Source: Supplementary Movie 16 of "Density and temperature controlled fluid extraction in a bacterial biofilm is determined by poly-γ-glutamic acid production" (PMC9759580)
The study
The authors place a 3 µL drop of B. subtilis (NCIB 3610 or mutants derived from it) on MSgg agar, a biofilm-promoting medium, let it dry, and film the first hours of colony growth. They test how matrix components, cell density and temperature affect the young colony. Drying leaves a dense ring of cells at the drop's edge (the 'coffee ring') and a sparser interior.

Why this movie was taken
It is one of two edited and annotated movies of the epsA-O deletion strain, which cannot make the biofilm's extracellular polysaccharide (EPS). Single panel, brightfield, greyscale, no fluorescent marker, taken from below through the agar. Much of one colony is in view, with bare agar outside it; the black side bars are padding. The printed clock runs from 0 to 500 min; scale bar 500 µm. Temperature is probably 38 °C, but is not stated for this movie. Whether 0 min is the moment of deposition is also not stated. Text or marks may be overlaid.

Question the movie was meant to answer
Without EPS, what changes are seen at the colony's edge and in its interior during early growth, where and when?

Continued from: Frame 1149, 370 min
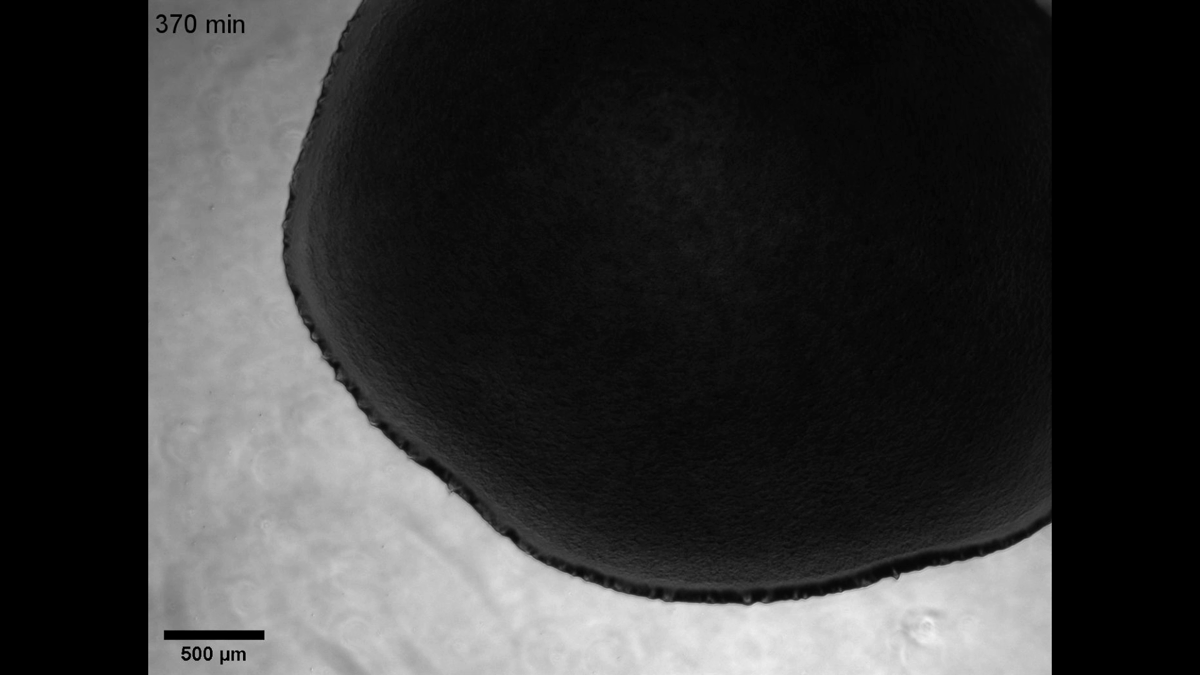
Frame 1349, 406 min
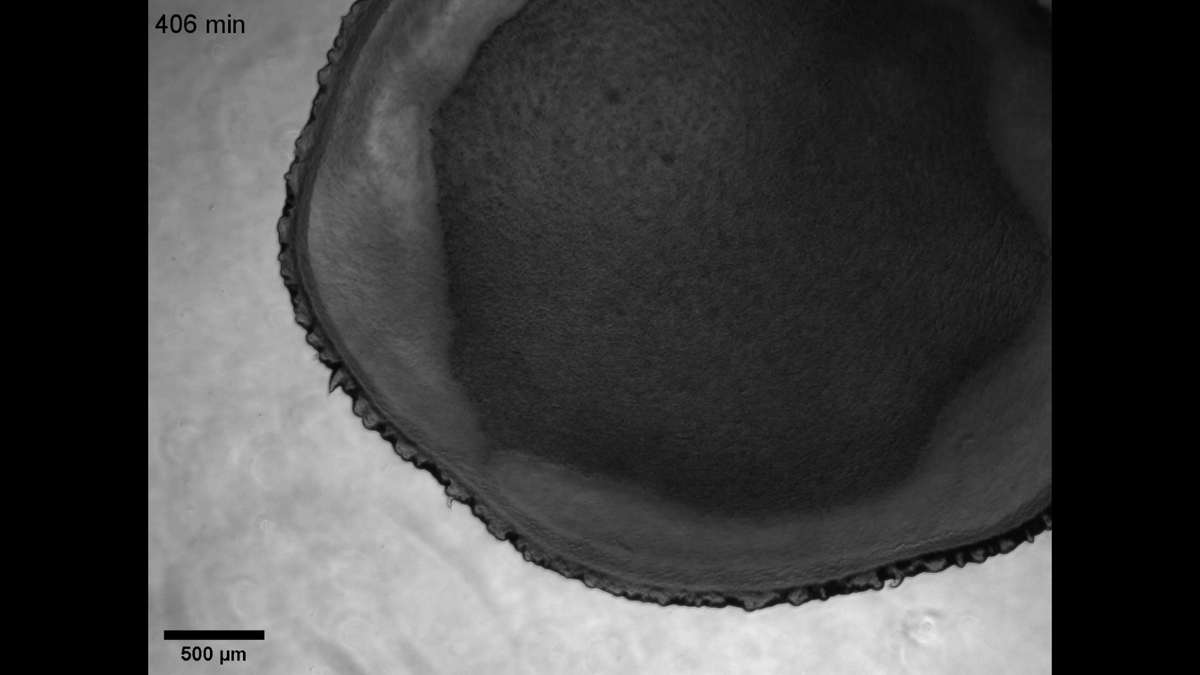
Stirring now stops in the mutant colony's outer zone, and the arrest sweeps inward behind a sharp front. A faint pale patch appears inside the rim near 378 min. By 392 min pale zones flank the mound at two separate places, and by 406 min they join along the rim. On one flank the front moves from about 350 to 750 µm inside the edge, roughly 20 µm/min. Behind it the fine texture holds still from image to image; ahead, it is still renewed within 2 min.

The cells have therefore probably stopped swimming, as the authors' annotated copy also concludes, and settled or packed into a layer that passes more light. Division cannot clear a layer this quickly; draining liquid or lysis could add to it but is not shown. The arrest cannot use the EpsE clutch, whose gene is deleted with the operon (PMC3000366). Loss of fluid, exhausted oxygen or nutrients, or an end to flagellar synthesis are possible triggers. Cells swept inward should darken the core, yet it brightens too while still stirred, so simple inward transfer is insufficient.

The margin's teeth enlarge into ruffled lobes. The edge gains about 20 µm on average, with teeth reaching up to about 45 µm beyond it, so outward creep is picking up again, probably through growth pressure or seepage.

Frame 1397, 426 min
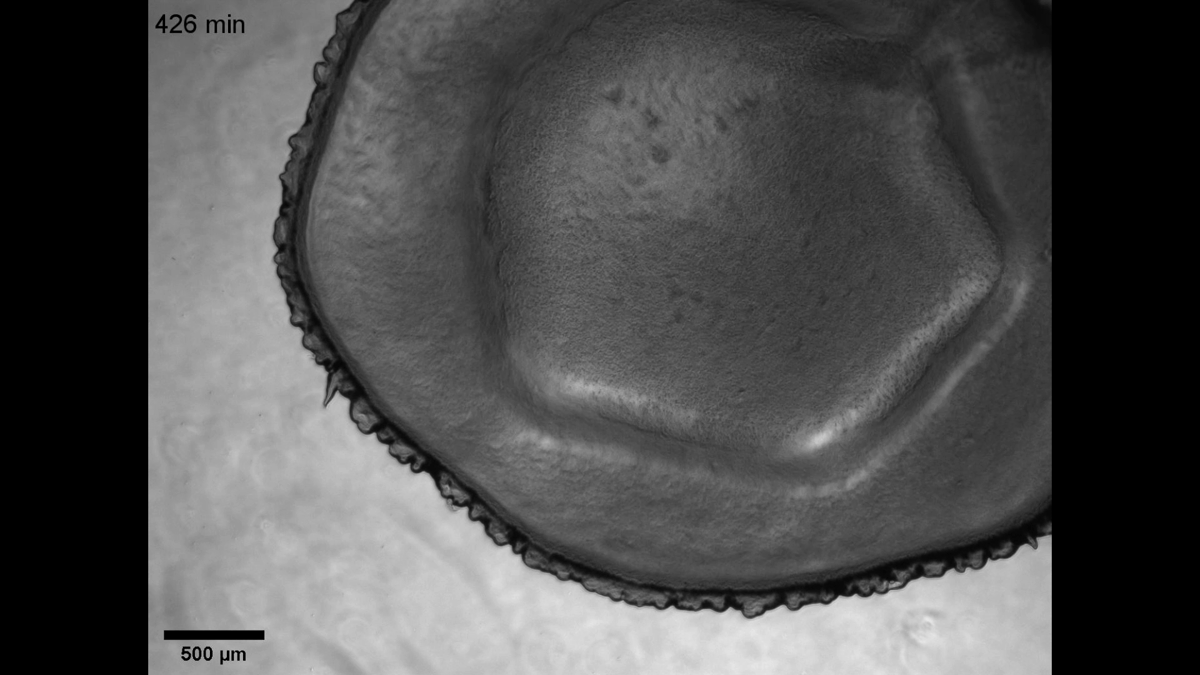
The inward-moving arrest front becomes a distinct structural boundary, and by the end of the interval the core it encloses is falling still as well. The boundary advances roughly 200-300 µm in 20 min, slowing on one flank to about 10 µm/min. Until about 416 min the core renews its fine texture within 2 min; by 426 min roughly half of the pattern persists, across a broad area rather than only beside the front. The remaining swimmers are probably stopping together, perhaps as fluid, oxygen or nutrients run short, so the front may be slowing because little moving material is left to arrest. Dark spots in the core hold their place throughout, probably as immobile clumps within the stirred layer, so the front is not squeezing the core inward.

The boundary straightens into polygonal sides. Bright bands strengthen outside it by 420 min and inside it by 424 min, leaving a dark strip between, as expected if a sloping step or groove bends light. Liquid may be receding from the outer layer, or cells may be settling into a stiffer mat held by TasA and BslA; neither is resolved.

The core brightens and turns grainier as it stills. Marginal lobes lengthen by about another 20 µm, so internal reorganisation again outpaces spreading, without EPS.

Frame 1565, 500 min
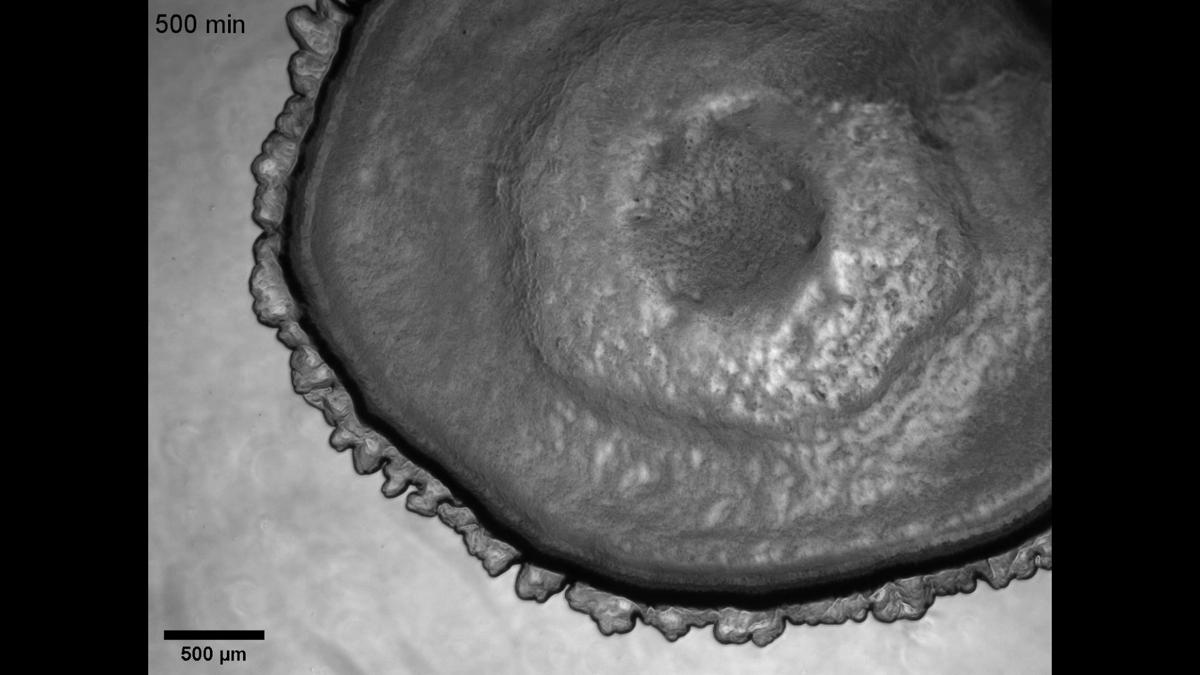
The mutant colony is now changing from a stirred fluid mound into a textured layer that holds its shape. The core's fine texture is nearly stationary by about 440 min, so movement on this scale has stopped almost everywhere. The polygonal step nearly stalls, shifting only about 40-200 µm in 74 min, while a second front runs inward from it. The dark core rounds up and shrinks from roughly 1.8 mm wide at 452 min to 1 mm, about 8 µm/min per side. Because the core is already almost still, and its dark spots stay put as this front reaches them, cells are probably being repacked or the layer drained in place rather than swimmers being arrested or swept inward. The belt left behind breaks into pale clumps and dark pits from about 452 min, perhaps cell aggregates held by TasA and BslA; local lysis is also possible.

The edge's renewed spreading accelerates to about 1.6 µm/min. Teeth grow and merge into fewer, broader lobes, gaining roughly 100-190 µm as a thin fringe, while the broadening black border suggests the mound behind is steepening. Growth pressure or surfactant-aided seepage could drive this without EPS. In other work, at later ages, an *epsH* mutant's edge also advanced, but at 0.74 against 4.25 µm/min in NCIB 3610 (PMC9486643).

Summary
This EPS-less colony passes through growth, a fluid and stirred phase, and arrest. Drying left a dense rim and a sparse lawn. The lawn filled by about 130 min, in turnovers running from the rim to the centre. The rim crept outward about 50 µm, and by 168 min had become a smooth, glossy ridge, probably as liquid entered it. It then widened inward at about 12-16 µm/min, faster than division plausibly allows, while its outer margin gained another 45 µm and almost stopped by 200 min. From about 180 min the band renewed its fine texture within 2 min, a stirring that followed the front inward. Branched radial streaks formed from 222 min. The interior closed by 298 min, leaving one mound stirred throughout, probably by swimming cells.

From 378 min stirring stopped from the outer zone inward behind a pale front, and the core stilled at about 420-440 min. A polygonal step remained, a second front shrank the dark core, and teeth at the margin became a lobed fringe. Flow, swimming and repacking are inferred; single cells were never resolved.

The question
Without EPS, the edge creeps to 168 min, advances briefly to about 200 min, then is nearly pinned. Fine scallops appear from about 325 min, and outward movement resumes from about 380-390 min, as the interior arrests, reaching about 1.6 µm/min by 500 min. The interior changes much more: filling, fluid invasion, closure, whole-colony stirring, then arrest.

The movie answers where and when clearly, but for one colony. The authors' annotated copy of it names the same phases: fluid influx, motility everywhere, a motility arrest front and resumed expansion. In a companion annotated colony of the same study, probably wild type, the stirred fluid stays in a ring, is labelled as opposed by interior growth, and arrests before the interior closes. EPS may therefore normally limit how far fluid and motility spread, but that colony's strain and temperature are not confirmed here, so the comparison is tentative. EpsE is also missing, so effects of EPS and of the flagellar clutch cannot be separated.

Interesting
1. Rim invasion covers about 1.3-1.6 mm between 168 and 284 min, and ends with the whole mound stirred. I am confident of the directional movement and the stirring, and less sure how much is swimming rather than flow. Track sparse fluorescent cells at video rate, and compare flagellar (*hag*, *motB*) and surfactin (*srfAA*) deletions in this background.

2. Motion stops behind a front although the EpsE clutch is deleted. The front stalls as the remaining core falls still at about 420-440 min, perhaps because nothing moving is left ahead of it. Drainage, starvation, or an end to flagellar synthesis could arrest the cells. Compare an *epsH* deletion, which keeps *epsE*, with an *epsE* clutch mutant, and add oxygen sensing, height profiling and a dead-cell dye.

3. At 500 min the mound's black border still lies near the 370 min margin, with the fringe outside it. A thin layer may have escaped a pinned mound; confidence is moderate. Vary agar wetness, and test *srfAA*, *tasA* and *bslA* deletions.

